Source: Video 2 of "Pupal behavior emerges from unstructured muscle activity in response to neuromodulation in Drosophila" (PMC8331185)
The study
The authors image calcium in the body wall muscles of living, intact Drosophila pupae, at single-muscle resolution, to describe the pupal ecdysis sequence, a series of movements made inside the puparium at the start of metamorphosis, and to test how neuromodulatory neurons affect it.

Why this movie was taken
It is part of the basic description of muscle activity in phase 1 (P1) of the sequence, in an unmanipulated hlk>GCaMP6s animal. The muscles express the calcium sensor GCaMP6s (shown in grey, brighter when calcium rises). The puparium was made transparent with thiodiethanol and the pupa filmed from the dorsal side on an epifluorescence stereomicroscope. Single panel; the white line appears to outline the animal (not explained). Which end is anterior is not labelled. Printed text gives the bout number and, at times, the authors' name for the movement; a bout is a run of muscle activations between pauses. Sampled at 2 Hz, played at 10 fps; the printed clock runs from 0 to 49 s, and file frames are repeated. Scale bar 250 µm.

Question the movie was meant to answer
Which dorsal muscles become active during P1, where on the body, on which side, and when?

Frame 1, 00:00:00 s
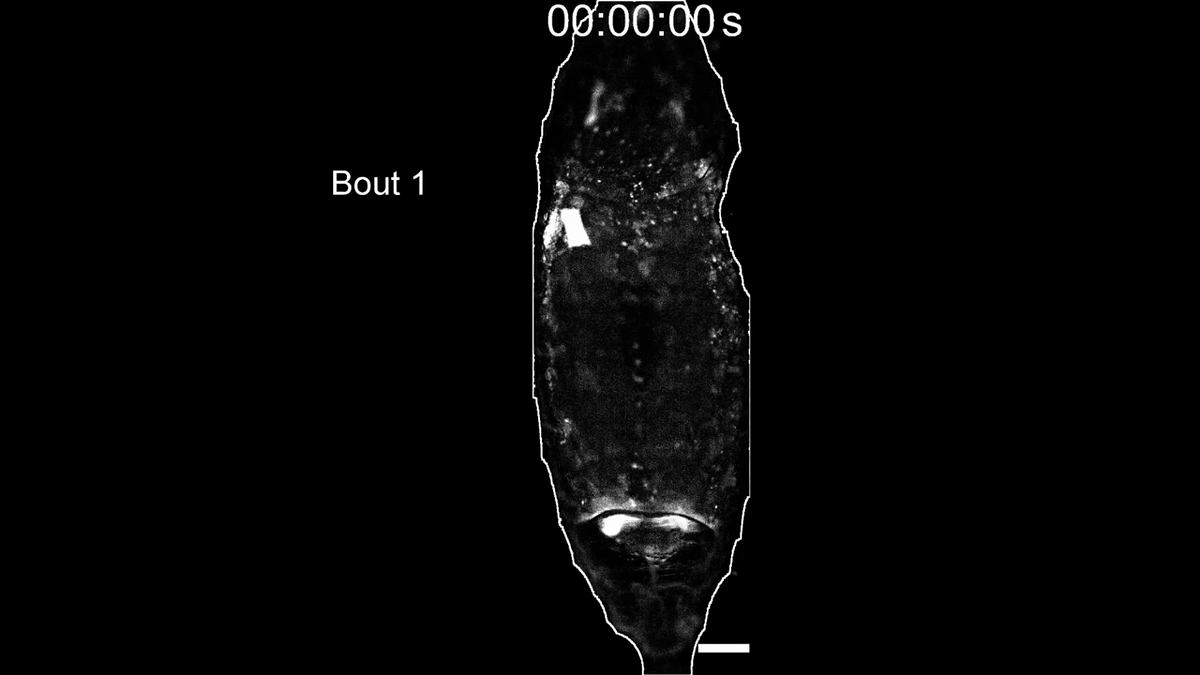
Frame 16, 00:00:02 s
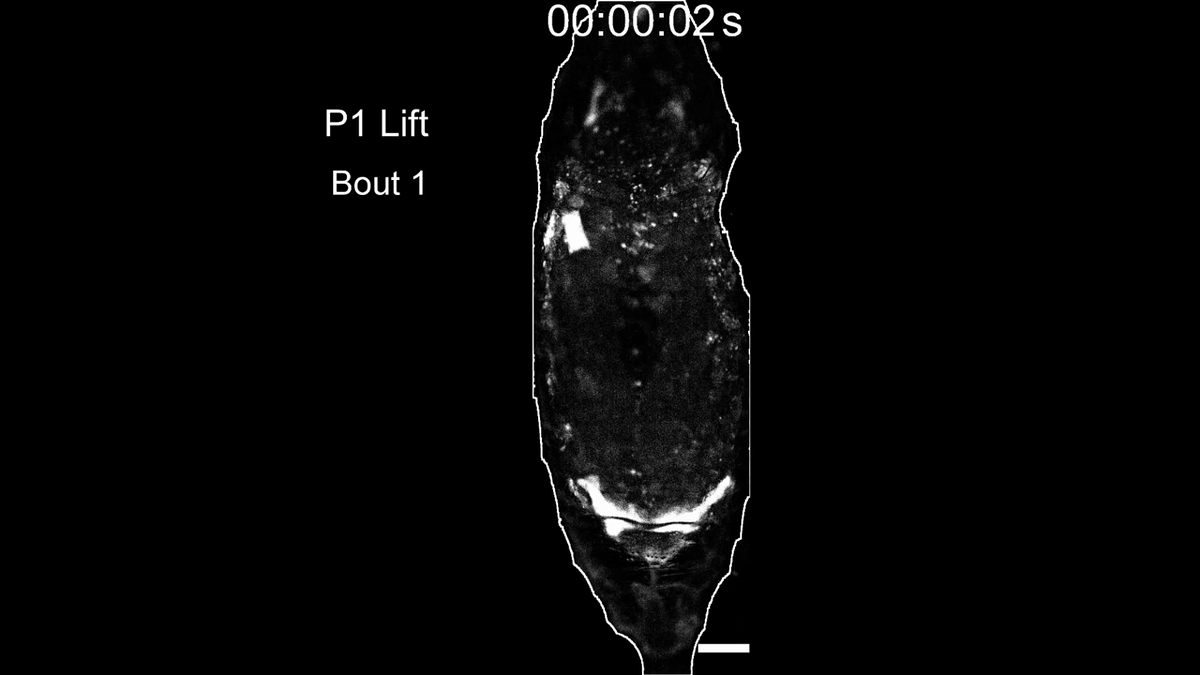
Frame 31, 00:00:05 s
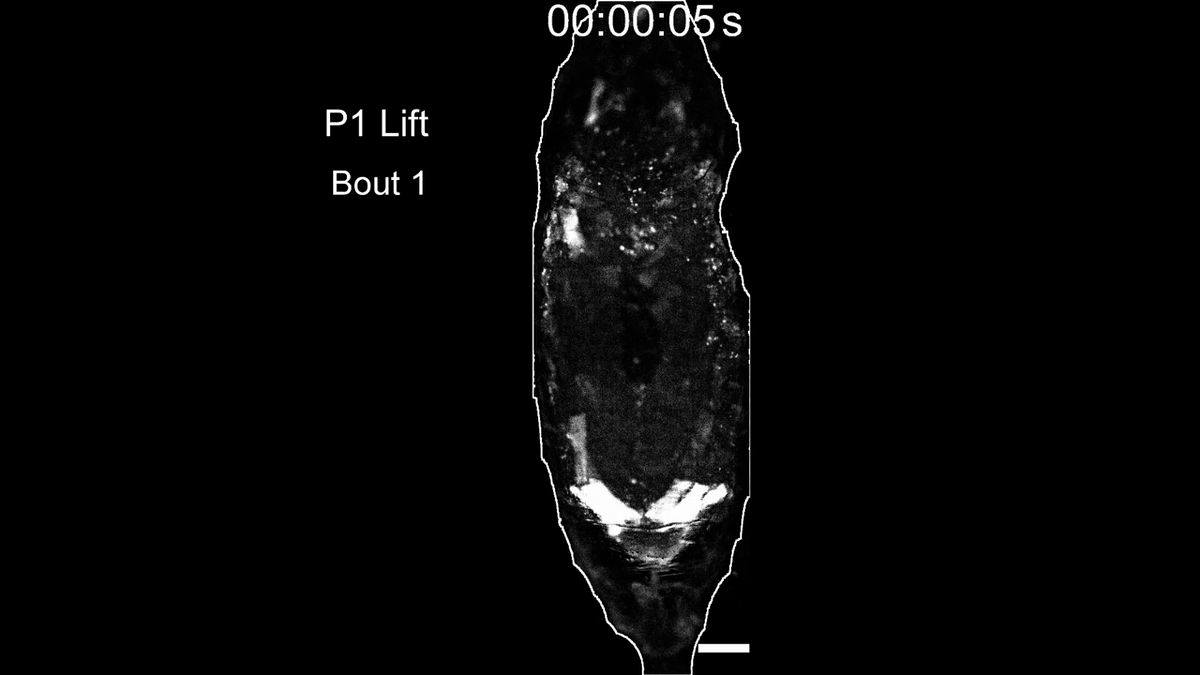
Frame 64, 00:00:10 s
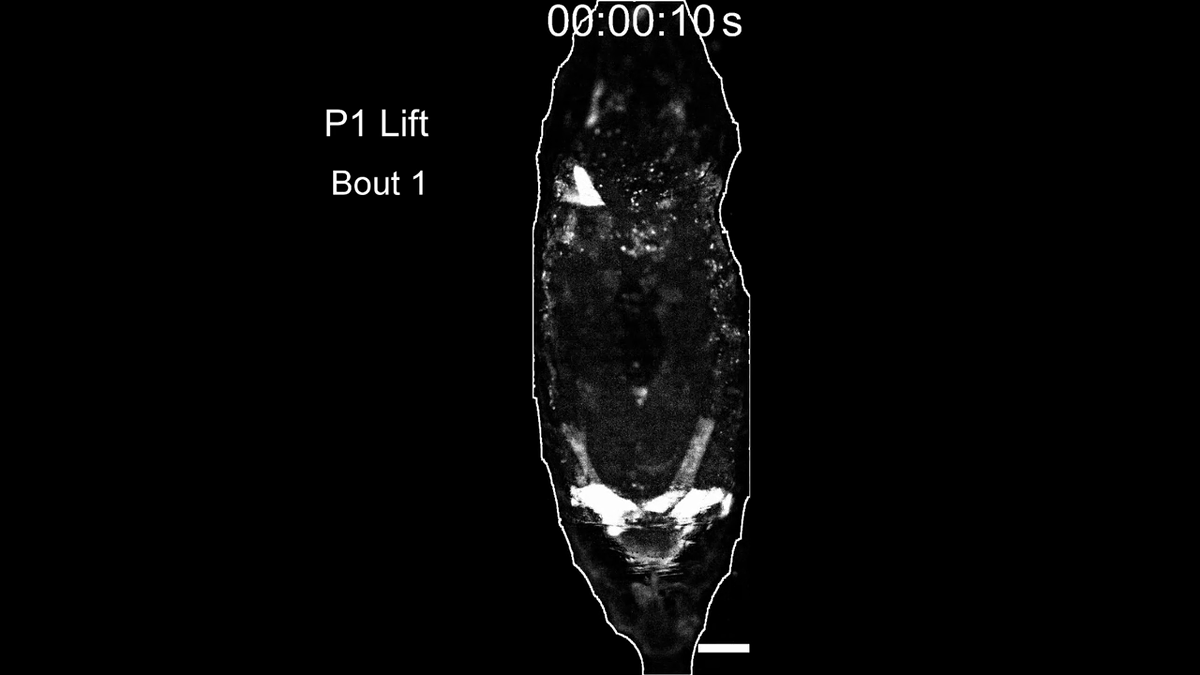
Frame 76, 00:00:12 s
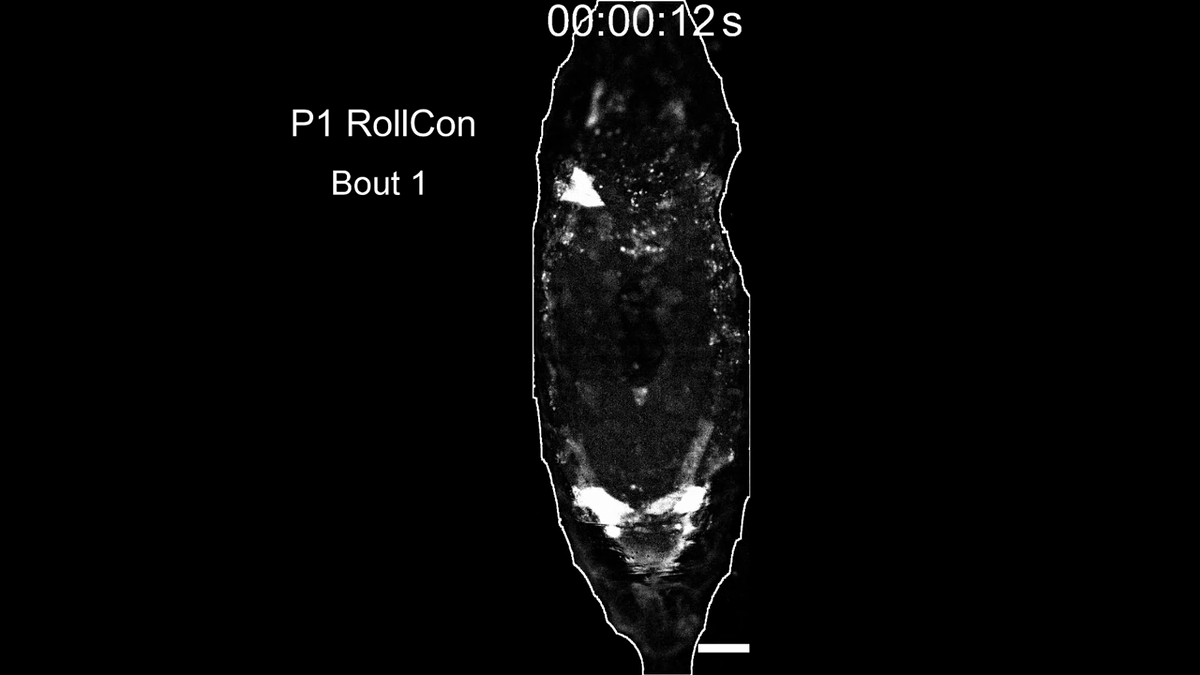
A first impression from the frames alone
Anterior muscles fire on the flank opposite the current roll in both bouts. Seen: the left anterior block, triangle and oblique fiber are active in turn through bout 1, while the roll runs on the right. The right anterior pair is active at about 37-46 s, while bout 2's roll builds on the left. The left oblique fiber comes on at about 14 s, close to when the right first strap saturates. It stays lit until about 26-29 s, just before lift 2. The right pair peaks at about 40-42 s, as the left first strap saturates. Inference: this could simply be successive waves overlapping on alternating flanks. It could also be a crossed anterior-posterior program that stabilises or twists the body against the roll. The close timing with opposite-side posterior events leaves the second reading open.

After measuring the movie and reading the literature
Slow muscle waves overlap on opposite flanks
In one fly pupa, front muscles on one side are lit while a rear-to-front contraction runs up the other side in both bouts filmed, probably because each slow wave is still finishing at the front when the next begins, although two bouts cannot rule out a crosswise link.

The decisive tests, many dorsal bouts and the animal's first phase 1 bout, cannot be run here; what follows rests on 2 bouts of 1 animal.

In phase 1 the pupa lifts its tail, then rolls a contraction forward along one flank, then the other. Front dorsal muscles on the flank opposite the roll are lit in 2 of 2 bouts. This part is seen and is no artefact.

Two readings compete. In the first, each roll is a slow wave whose front end outlasts its bout. On the left, activity moves forward without a left roll: A2 block before 0 s, A1 triangle 6.5 s, A1 oblique 14.5 s. On the right the roll climbs A5, A4, A3 at about 13.5, 19.5, 21.5 s, edge muscles at A2 at 23 s and dorsal A2 at 38-39.5 s. Edge activity reaches the A2 row on the roll's own flank in 2 of 2 rolls. Bouts last 31 s with pauses of 3.4 s and sides alternate, so overlap is expected.

In the second, front muscles are tied to the opposite roll. Three of six start 0.5-2.5 s after its label, but three start 3 to over 12 s before it, and the A2 row has opposite timing in the two bouts. A fixed lock is therefore not supported.

Evidence also goes against the wave account. The right dorsal wave pauses 16.5 s between A3 and A2 and resumes as the left roll begins. Its delay from its own roll, about 26 s, differs from 10-11 s in the lateral Video 3. The left roll that would have lit the left muscles was not filmed. Left and right light different-looking muscles, and the authors report idiosyncratic activity persisting in phase 1. I put overlap at 70%, crossed gating at 15%, idiosyncratic firing at 13%. Segment names are inferred. Lateral movies show one flank, so the crossed pairing was tested in 0 of 3 other movies.

The source shows the pattern without comment: Fig 2A appears to be this recording, and Fig 7B shows the left oblique lit, unoutlined, in a right roll. A contralateral front movement, the Brace, is named only for P2/P3. A lateral bout montage shows the front end lit late. Overlap of waves is reported in larval nerve cords. What is left as new is only the muscle-by-muscle timing of the overlap: a small case of a known kind.

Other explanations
(a) Crossed program, or gating of the dorsal anterior muscles by the opposite roll: about 15%. For: 3 of 6 anterior muscles (left oblique, right medial and lateral A2) start 0.5-2.5 s after the opposite RollCon label; the 16.5 s dorsal pause; P2 has a true contralateral movement, the Brace. Against: the other 3 of 6 start 3 to over 12 s before the label. The Brace uses lateral transverse muscles and M8, not dorsal longitudinals.
(b) Idiosyncratic, P0-like anterior activity mixed into P1: about 13%. For: the paper says such activity persists in P1-P3; different muscles on the two sides; P0 movie shows isolated anterior firing; unequal delays. Against: ordered forward progression on the left.
(c) Display artefact, drift or splice: about 2% at most. Repeats uniform throughout; muscles have sharp borders and smooth rise and fall. Tilt: both anterior sides are visible in one view.

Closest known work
Nearest, PMC8331185 (source, opened in passages): apparently the same recording in Fig 2A; alternation and P-to-A waves stated; the anterior activity opposite the roll is drawn without comment. Left as new: only the per-muscle timing of the overlap in 2 bouts.
PMC5720592 (Diao 2017, opened in passages): Phase I rolling waves of anteriorly directed contractions alternating side to side; left and right Phase I muscle signals poorly correlated. No single-muscle anterior timing in those passages.
PMC4581697 (opened in passages): alternating, anteriorly directed rolling contractions in pre-ecdysis.
PMC4637366 (opened in passages): larval isolated CNS; forward-wave phases above 360 degrees, said to indicate overlap of waves, and asymmetric thoracic/anterior abdominal activity concomitant with forward waves in 2.6% and backward waves in 19% of asymmetric activity. Same kind of overlap; different stage, bilateral waves.
PMC12393706 (opened in passages): nothing relevant returned.
PMC8716061, PMC13615696, PMC3616270, PMC12088524: search listings only.

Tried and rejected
Locking to the opposite RollCon label: 3 of 6 anterior muscles start 0.5-2.5 s after it, 3 of 6 start 3 to over 12 s before it; a fixed crossed lock is not supported, partial coupling is not excluded. Constant same-flank delay: also fails (about 26 s here, 10-11 s in Video 3). Edge-row onsets in a check are mostly ordered but rows of 25 px are noisy: several give no onset or a late one (right rows 300, 325, 375, 450; left rows 250, 400, 450), because muscles move out of the box. Random-box control in a check overlapped active muscles, so it is not a noise estimate; baseline sd was used. Splices: none found. First P1 bout: not available.

